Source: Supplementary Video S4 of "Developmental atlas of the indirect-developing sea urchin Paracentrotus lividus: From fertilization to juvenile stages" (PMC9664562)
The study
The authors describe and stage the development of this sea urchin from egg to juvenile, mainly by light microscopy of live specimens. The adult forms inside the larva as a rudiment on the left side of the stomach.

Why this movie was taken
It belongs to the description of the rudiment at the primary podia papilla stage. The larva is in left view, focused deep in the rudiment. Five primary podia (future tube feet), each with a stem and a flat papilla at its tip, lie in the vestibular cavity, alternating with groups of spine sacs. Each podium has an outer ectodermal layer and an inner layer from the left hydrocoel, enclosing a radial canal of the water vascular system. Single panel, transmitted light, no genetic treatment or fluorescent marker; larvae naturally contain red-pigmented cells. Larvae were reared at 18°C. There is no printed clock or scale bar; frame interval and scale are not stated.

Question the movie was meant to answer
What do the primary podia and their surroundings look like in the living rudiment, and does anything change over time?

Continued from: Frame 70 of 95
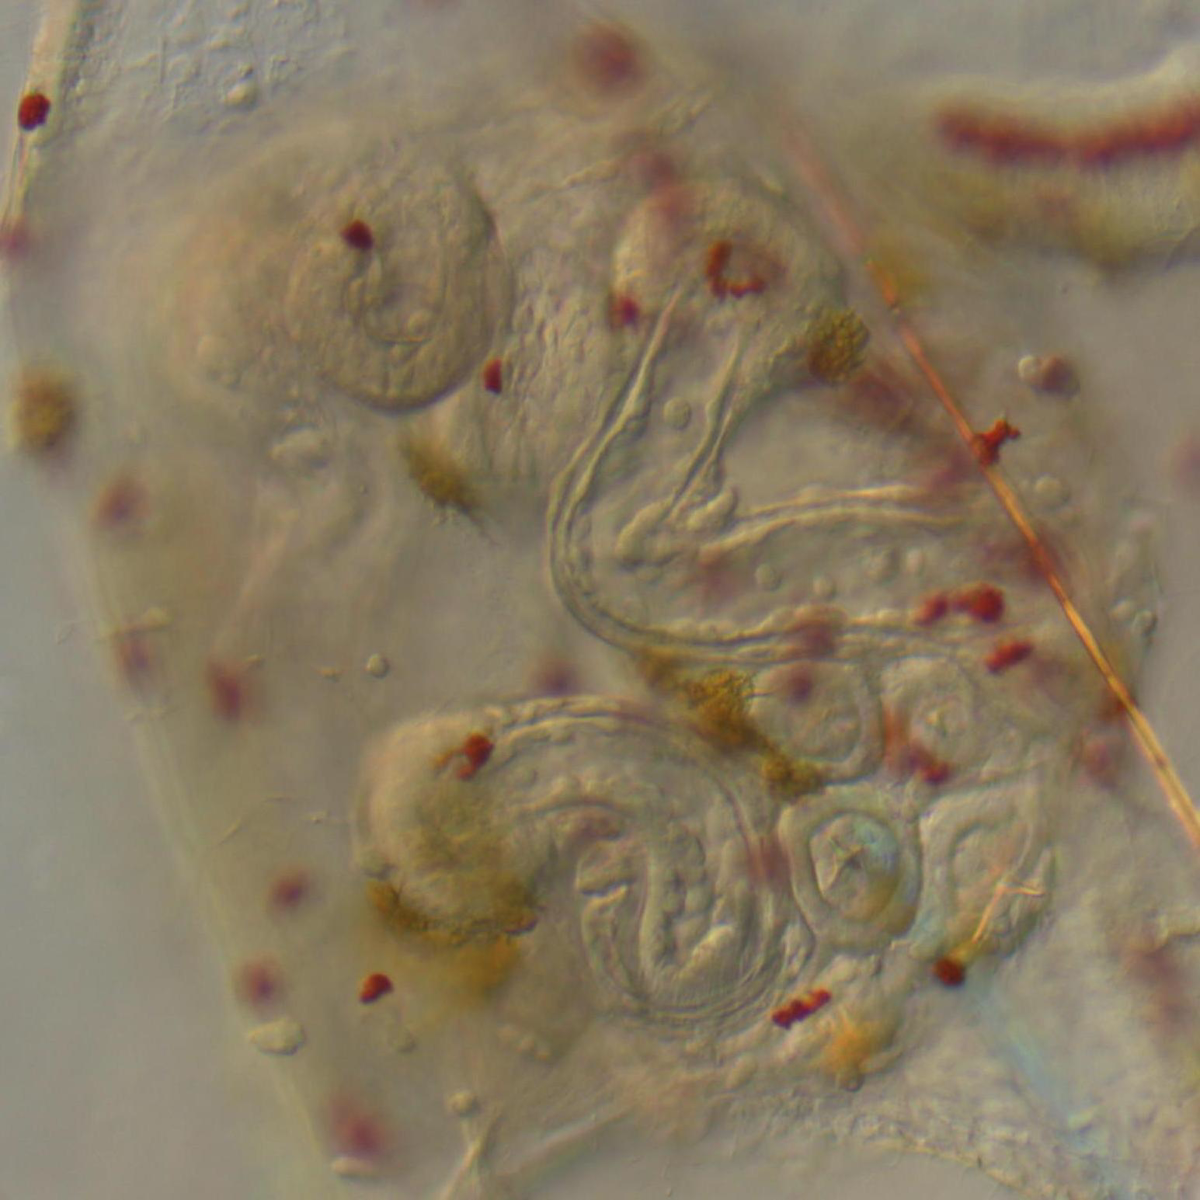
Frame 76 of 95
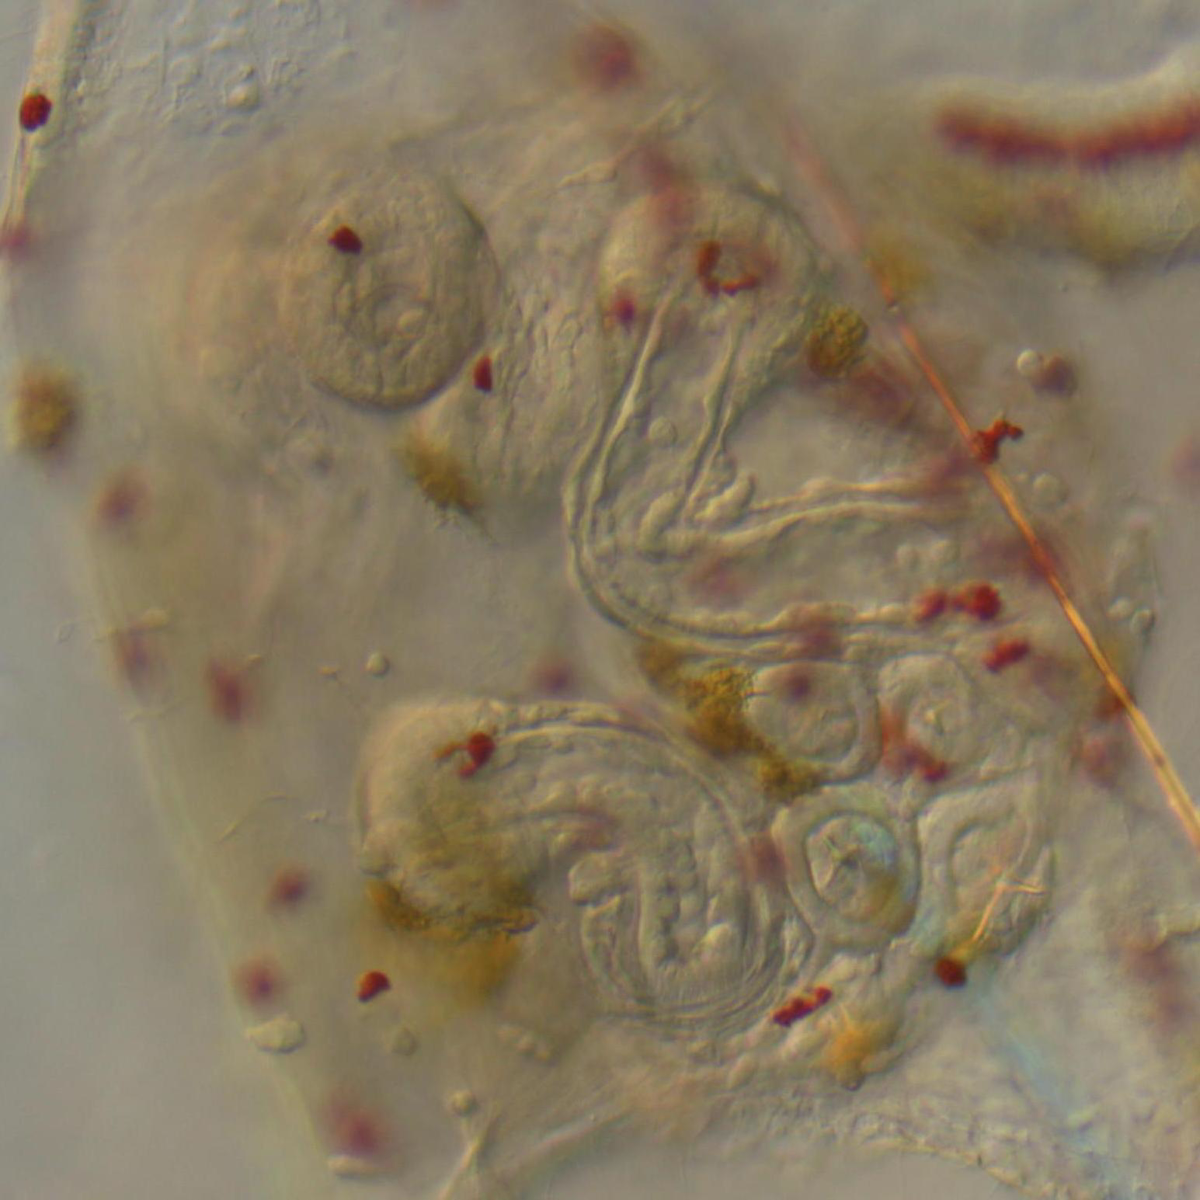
The bent podium has begun to shorten as its canal probably keeps draining. Its mid-stem draws back from the neighbour in building steps, largest at the end, while tip and base keep their distance, so the inner tube's outer wall between them shortens by roughly 8%. The distal end swings slightly toward the neighbour. The pair of round bodies in the proximal stem moves further baseward past nearly still pigment cells. The body beyond the bend shifts sideways with its walls but also slips baseward, so outflow may now reach the distal canal. Contraction of the lining shortening the stem and expelling fluid explains both changes.

The neighbour has stopped advancing: its pigment cell drifts only sideways, toward the leftmost podium. Drainage without further extension weakens the case for simple exchange between these two. The leftmost podium shifts the same way, mostly in the last step, and its U rounds into smaller loops as it turns end-on. Contact with the distal end may be nudging both podia. The curled podium and spine sacs barely change.

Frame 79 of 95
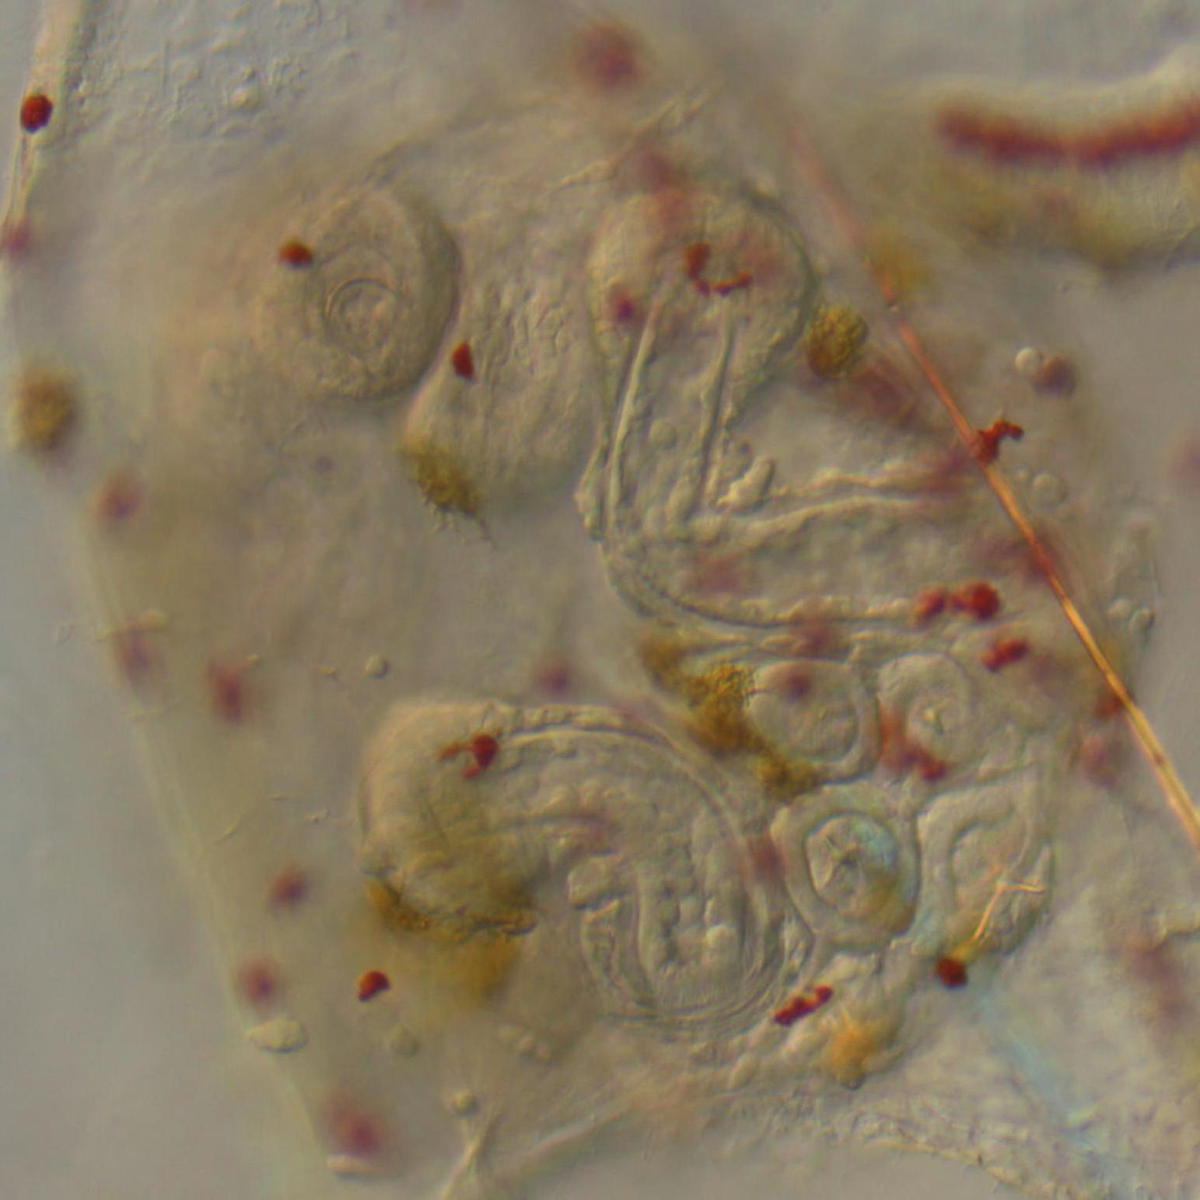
The bent podium keeps shortening, and its outer ectoderm probably now has slack. The mid-stem's inner tube and the wall below it draw away from the neighbour, losing roughly another 6% of length between tip and base, but a patch of the outer layer lags behind and crumples into a small wrinkle on the outside of the bend. This fits contraction of the hydrocoel-derived lining, with the ectoderm following passively. The round body beyond the bend stays almost in place, so distal outflow has probably paused. The pair in the proximal stem can no longer be made out, either carried baseward or out of focus.

The leftmost podium swings steadily away from its neighbour, and its inner tube sharpens into small concentric rings, now almost end-on. Its pigment cell travels further than its outer edge, which supports rotation. The neighbour's pigment cell follows less far, and the bent podium's distal end shifts least. Nudging, suggested last time, is therefore unlikely to drive the leftmost podium; its own muscle bending it fits better. The curled podium and spine sacs barely change.

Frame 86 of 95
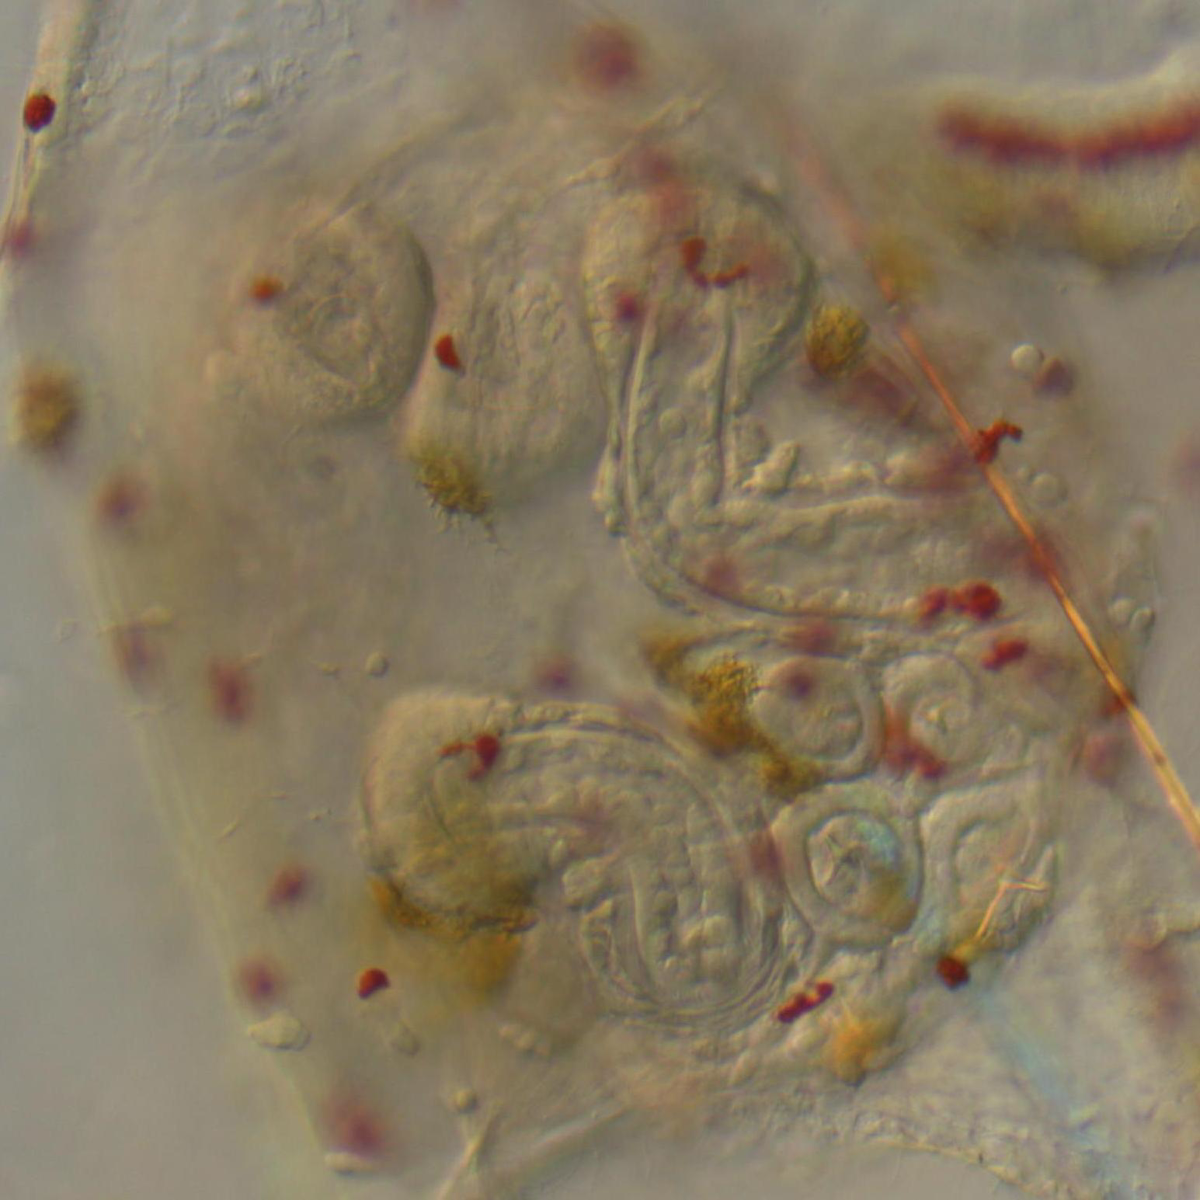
The leftmost podium is still bending away from its neighbour, probably under its own muscle, and it turns as it goes. Its pigment cell travels further than its outer edge, mostly early on, then only creeps toward the cavity. The inner tube's sharp rings give way to a folded, roughly triangular outline while the pigment cell dims. The focal plane therefore probably crosses a different level of the podium now, although contraction folding the lining could also contribute.

The neighbour's pigment cell shifts the same way, less far, and holds, while its papilla stays almost still, so the stem rolls or leans rather than extends.

The bent podium continues to shorten, by roughly another 7%, as its mid-stem and inner corner draw away from the neighbour with the distal end nearly fixed. The ectodermal wrinkle now moves along with the wall, so the outer layer has caught up but kept its slack. The round body moves no further than the walls, giving no sign of flow. In the curled podium, only a faint crease appears near the tip.

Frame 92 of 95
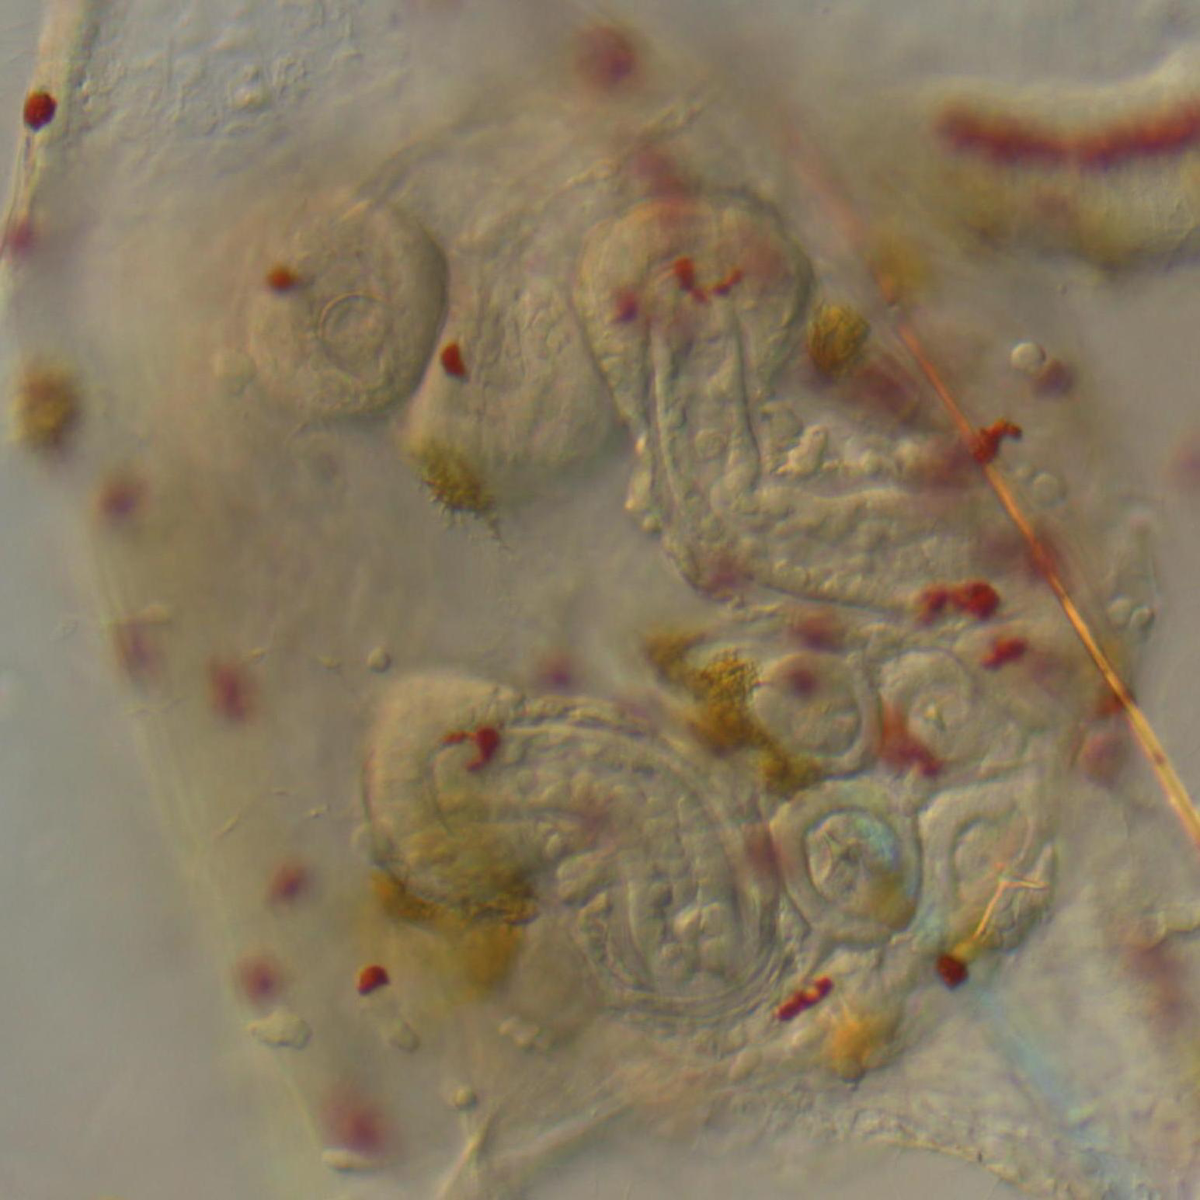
The bent podium keeps shortening, now fast, and creases its outer curve. The outer wall moves in steadily and the smooth curve becomes angular, while the angle between distal and basal stem opens. The wall between tip and base loses roughly 13% of its length, and the adjacent stem pigment cell and the more basal ones hardly shift. The lining bunches at the inner corner and the tip draws slightly baseward, so contraction of the lining is probably shortening the stem. The round body moves sideways with the walls and slightly baseward, about as far as the tip tissue, so it gives no clear sign of flow.

The neighbour's papilla stays put, but its flank bulges into the vacated space, suggesting released contact pressure. The leftmost podium reverses, swinging slightly back toward it; its folded inner outline gives way to a smooth ring, more likely rotation or a different level in focus than new structure. The curled podium's outer curve bulges slightly into the cavity, while the spine sacs hold still.

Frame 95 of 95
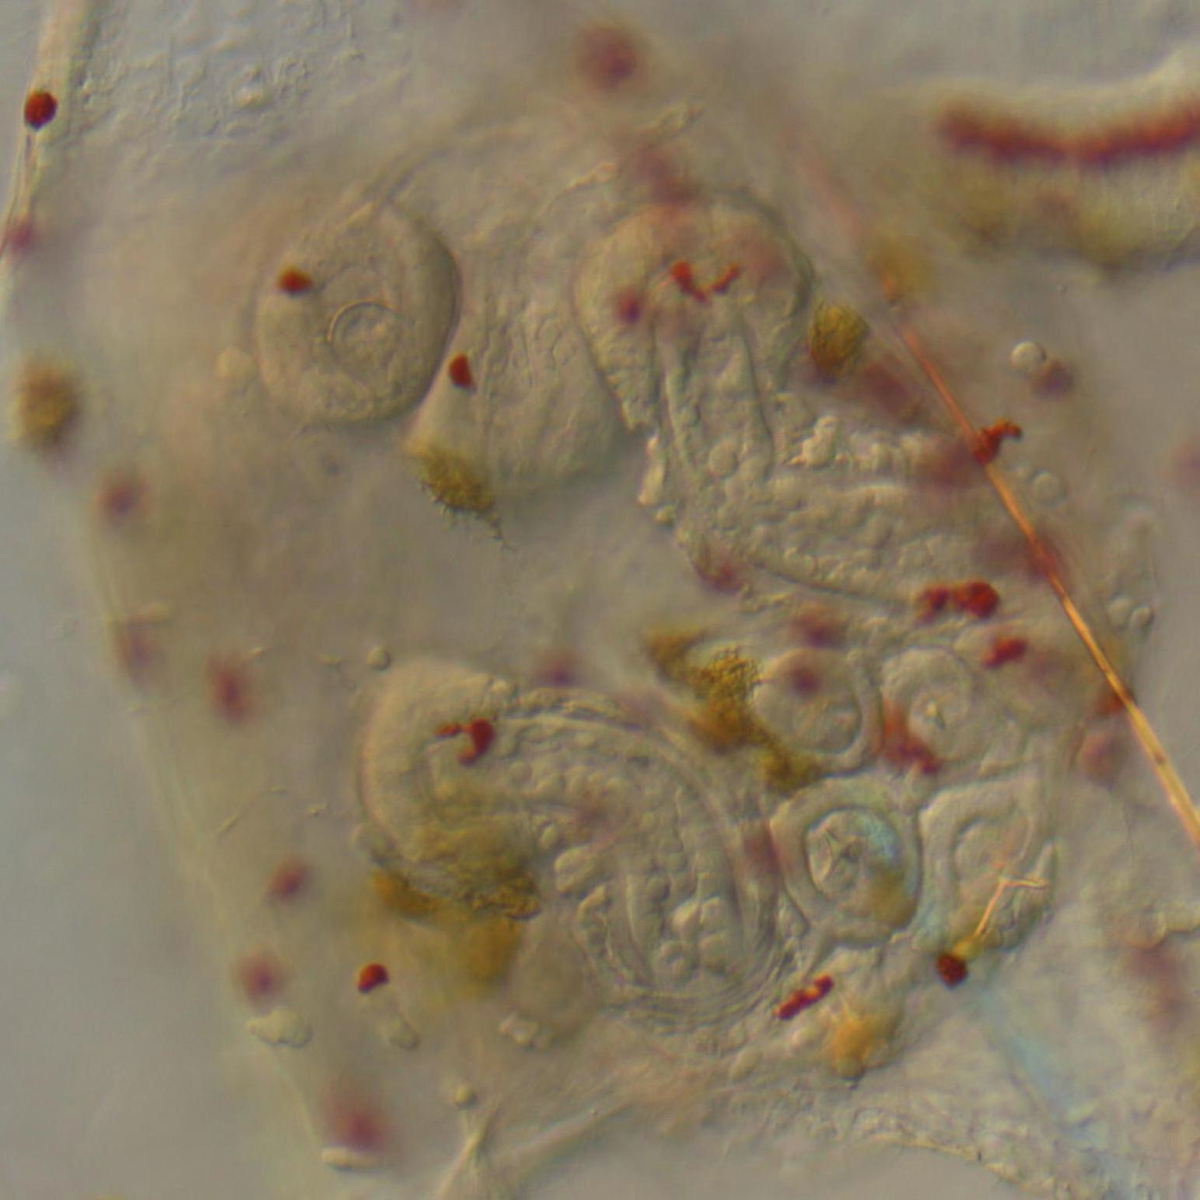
The bent podium is still shortening and creasing as the movie ends, and is now about as short as it was at the start. Its inner tube and inner corner draw further from the neighbour while the stem pigment cells stay nearly fixed. The outer ectoderm folds into a sharper notch beside the wrinkle, as expected if the contracting lining leaves its covering slack. The round body moves sideways with the walls but also slips baseward, mostly in the last step and further than the distal pigment cells, so a little outflow has probably resumed.

The leftmost podium keeps swinging toward the neighbour, its ring, pigment cell and edge moving together, so it now leans more than it rotates. The neighbour's pigment cell shifts slightly toward the cavity, while the granular patch beyond its end holds its place. The curled podium pushes gently outward, its end slightly ahead of its pigment cell.

The spine sacs stay still. Overall, the movie supports independently motile podia containing moving fluid before metamorphosis, but it does not establish fluid exchange between them.

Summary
The podia of this rudiment are already working organs that extend, shorten, bend and turn inside the vestibular cavity. Each combines an outer ectoderm, a hydrocoel-derived lining and a fluid-filled canal; contraction of the lining against this fluid probably drives the motion. Juveniles of this species have muscle lining the podial lumen (PMC9454927). Times are frame numbers because the interval is unknown.

The curled podium reached out until about frame 11, stayed extended to about 34, drew back by 43 and edged outward by 95. The two neighbouring podia withdrew during frames 18–43; the leftmost turned almost end-on by 39, so much of its withdrawal is tilt. The other re-extended around 43–50 and 58–70. The bent podium opened into a smooth-walled tube by 21, then lengthened into a tight loop from 34 to 58, and shortened and wrinkled from 70 to 95. Its inner tube's outer wall, measured between the same pigment cells, gained about 40% from frame 1 to 58 and lost about a third by 95, ending close to its starting length. This reversibility indicates movement rather than growth. Round bodies, probably coelomocytes, moved tipward (6–11, 34–39) and baseward (12–16, 21–27, 54–76) past nearly still walls, with brief reversals between, so the fluid probably shuttles. The spine sacs stayed nearly still.

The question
The movie answers partly. It shows well what the podia look like: ectoderm around a distinct inner tube and canal (frames 21, 43, 70), fine lines near the papillae that are probably early skeleton (1, 21), and a neighbouring group of four concentric spine sacs throughout. It clearly shows change over time: the podia move independently and reversibly (compare 1, 21, 58 and 95), while the spine sacs and larval rod hold their places.

Only four podia can be followed, so the fivefold alternation with spine-sac groups is not shown; a faint deeper profile uncovered from about 35 may be another podium or a fold of the vestibule. One focal plane cannot fully separate shortening from tilting, and without a frame interval or scale no speeds can be given. Development itself is not visible.

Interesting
Round bodies reverse direction in the bent podium's canal. The study's companion movie of coelomocytes moving back and forth in the ring and radial canals supports reading them as coelomocytes. They moved baseward as the stem shortened (21–26, 70–76) and tipward as it lengthened (34–43), though not in every interval. I am fairly confident of flow that helps change length, but not of exchange between podia, since its timing matched the neighbour's movements inconsistently. Tracking injected beads through all the canals, with and without muscle relaxant, would test both.

The bent podium's ectoderm is smooth when extended (21–70) and wrinkled when drawn in (1, 79–95). The lining may contract while the ectoderm folds passively. I am moderately confident. Labelling muscle and membranes live, then relaxing the muscle, would test this.

Pigment cells change shape even in nearly still tissue: one beside the larval rod is hooked at frame 1 and branched by 70, and one below the spine sacs becomes beaded. They may be actively remodelling or patrolling as immune cells. I am moderately confident of the change, but not of its function. Three-dimensional tracking, with actin inhibition or a bacterial challenge, would test it.

